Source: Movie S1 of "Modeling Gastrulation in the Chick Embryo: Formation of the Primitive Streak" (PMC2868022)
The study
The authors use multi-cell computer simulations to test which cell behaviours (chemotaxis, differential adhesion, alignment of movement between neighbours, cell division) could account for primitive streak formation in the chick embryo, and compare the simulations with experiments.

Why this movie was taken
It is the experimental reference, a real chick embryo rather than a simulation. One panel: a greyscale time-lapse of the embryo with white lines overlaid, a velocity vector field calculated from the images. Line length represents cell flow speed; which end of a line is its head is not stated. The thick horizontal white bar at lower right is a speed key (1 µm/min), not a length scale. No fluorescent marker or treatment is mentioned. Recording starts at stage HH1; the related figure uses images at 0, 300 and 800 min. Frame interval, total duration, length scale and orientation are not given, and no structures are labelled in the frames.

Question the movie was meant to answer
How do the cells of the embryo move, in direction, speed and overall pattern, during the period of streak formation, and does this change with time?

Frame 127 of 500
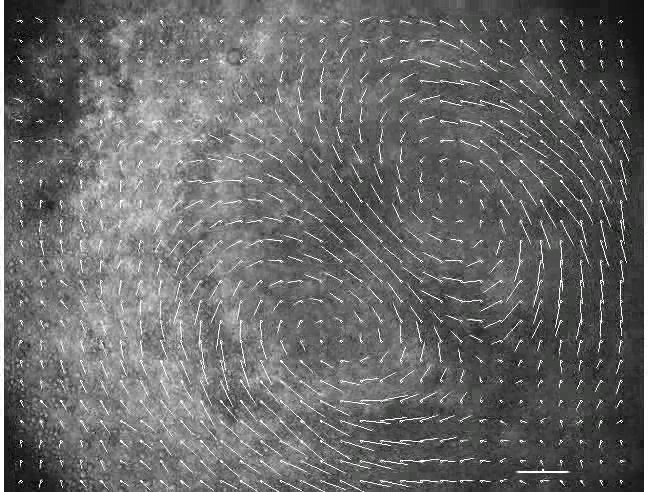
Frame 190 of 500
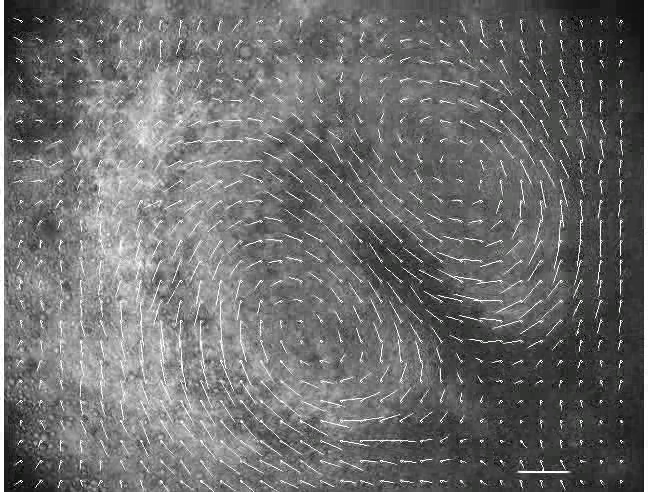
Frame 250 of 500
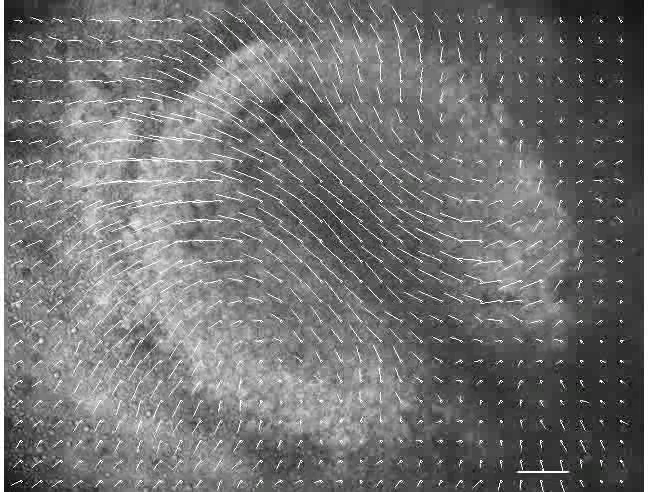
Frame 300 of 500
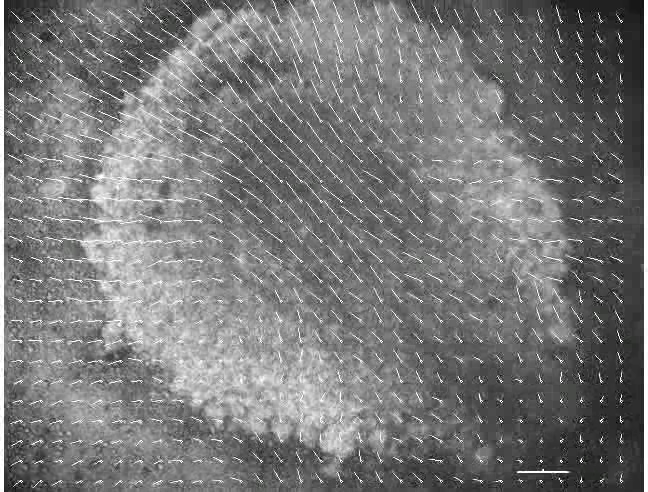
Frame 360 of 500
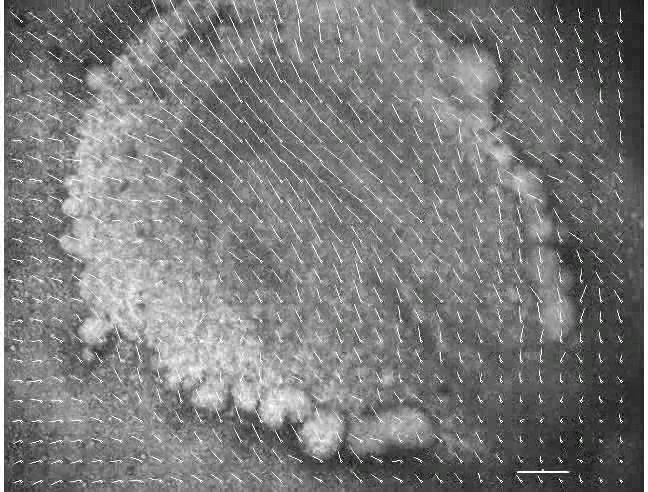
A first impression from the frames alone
The vortices may be hidden by added outward motion rather than switched off. Between about frames 190 and 250 the closed loops open, the far-flank one first. Over the same frames, tissue ahead of the stream and beside it starts moving outward. Adding translation or stretch to a vortex pair removes its slow centres even if the tissue keeps rotating. 'End of the polonaise' could then be a change of reference frame. The still posterior corner argues against pure translation, so spreading anchored at the posterior is the likelier addition. This matters for models that treat vortex disappearance as a change in cell behaviour. It is also relevant to how far streak elongation needs the polonaise, because the dark band keeps lengthening meanwhile.

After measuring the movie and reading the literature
Chick embryo whirlpools: half fading, half hidden
In one filmed chick embryo, the twin whirlpools of cell movement beside the forming primitive streak vanish from view while the tissue is still turning at roughly half to two thirds of its earlier rate, so their disappearance combines a real weakening of rotation with a growing forward and outward movement.

First, what could not be tested. This is one embryo without fixed marks or a known focal layer, and the other movies are simulations. The cause of the added motion is therefore untested.

As the chick primitive streak forms, cells on either side circulate in two opposite whirlpools, the polonaise. Here they seem to end around frames 190-250. The first reader asked whether they stop or are hidden by added outward movement. Vorticity, a local turning rate that translation and symmetric stretch do not change, can answer this.

I digitised the printed vectors and checked them against image motion with the overlay masked. The observation holds: streamlines stop closing on the far flank about 8 frames before the near flank, both centres are last seen at frame 241, and mean axial motion and expansion rise from about zero.

The interpretation is half right. At loop loss, vorticity is 56-65% of plateau in the overlay and 50% and 66% on the two flanks by independent correlation, where 8 of 8 fits keep the right sign and turn more than they strain. On both flanks 15 of 15 sampled frames from 245 to 301 exceed the 95th percentile of a jet-shear null. "No loops" is not "no rotation" at that time.

But rotation truly declined. The stream did not speed up, while lateral tissue went from flowing backwards at about 0.5 to almost still. Translation alone would need 0.45-0.55 units to remove the frame-177 centres, about twice the 0.25 that occurred. Swapping parts between frames 177 and 249 shows that loops survive either change alone and vanish with both, though some other swaps left single or stray centres.

Three results went against me. The far loop began opening when its flank had lost slightly more rotation than the near one (0.90 versus 0.96 at frame 185), so opening order does not support masking. Later persistence is weak: a sparse correlation series put the far flank near zero from frame 277, a denser one kept the sign in 16 of 16 later fits but exceeded strain in only 4 of 8 after frame 300. Constant stream speed is supported by the overlay and dense correlation but not by the sparse series.

The source paper's Fig 1 legend describes rotation turning into axial flow, and its text says simulated growth weakens vortices; vorticity is plotted only for simulations. The nearest paper, PMC12137940, speaks of sustained vortical flow to HH4 and of separating rotation from compressibility. What is left is a quantified timing in one embryo: a new case of a known kind.

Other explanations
1) Pure change of reference frame. Against: stream-to-limb difference, independent of translation, falls 0.90 to 0.51 (far) and 0.97 to 0.61 (near) by f249; PIV vorticity falls too. Under 5%.
2) Vortices simply switched off at loop loss. Against: 8/8 PIV fits and 30/30 overlay flank-frames still rotation-dominated. For: rotation really falls 35-50%. About 5% as sole cause.
3) Residual vorticity is only shear beside a jet. At loop loss about 5%: the parallel-jet null has a median 48% rotation-dominated nodes (95th percentile 76%, maximum 95%), against 89-100% observed for f245-301. After about f300 about 40%: only 4/8 PIV fits exceed strain.
4) Stage or membrane drift supplies the translation. Against: corners move differently and the lower right hardly moves. For: that corner is dark and compressed; no fixed mark. About 15%.
5) Change of tracked layer or focus as a bright-rimmed disc appears from about f230. Not excluded; overlay and texture agree less by f301 (0.64). About 15% as contributor.
6) Areal dilution of vorticity. Fitted expansion gives about 13% over 80 frames (inference), too little.

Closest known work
Nearest: PMC12137940 (opened). Says its model is consistent with observations of sustained vortical flows at HH4 with positive divergence in extraembryonic tissue, and cites earlier use of vorticity and Helmholtz decomposition to separate rotation from compressibility. Same: rotation and expansion as separable parts, late vortical flow. Left as new: timing of loop opening against vorticity, and the split between lost rotation and added motion, in one embryo.
PMC11087055 (opened): warns that slight curves and full rotations get the same vorticity colour, so vorticity is shown where no bilateral vortex is maintained. Same distinction; no background subtraction in the passages read.
PMC11831138 (opened): hourly flow plots over 10 h to HH3 with vorticity; flow later shifts to lateral movement. Same kind of measure; stops earlier.
PMC7511600 (opened): rotational flow in epiblast while area opaca expands; strain split into isotropic and anisotropic parts.
PMC10699781 (opened): models convergent extension and vortical flows; no test of their disappearance in the passages read.
PMC2868022 (source, opened): qualitative transition only.

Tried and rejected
First digitisation ran lines through neighbouring nodes; replaced by node-masked tracing.
Rotational registration of texture patches failed its own control: right on the far flank at f141 (22 vs 22.8 deg), half on the near (-12 vs -24), three-fold too high on the far at f249 (38 vs 11), wrong sign on the near at f277 (26 vs -10); not used.
Single-frame PIV with 7-12 points: far vorticity 12.8 where the overlay gave 18.0 at f141; f301 near interval includes zero [-14.7, 0.4] and far strain (4.5) exceeds vorticity (3.4). Sparse 9-point series scattered widely; replaced by pooled dense PIV.
Opening order as evidence for masking: withdrawn after a check.
Absolute units rejected: only about 1.5-1.7 px/frame per bar unit was measured; interval and length scale are unknown. All conclusions use ratios.
Mean subtraction alone can create loops from any jet, hence the shear, swap and null tests.

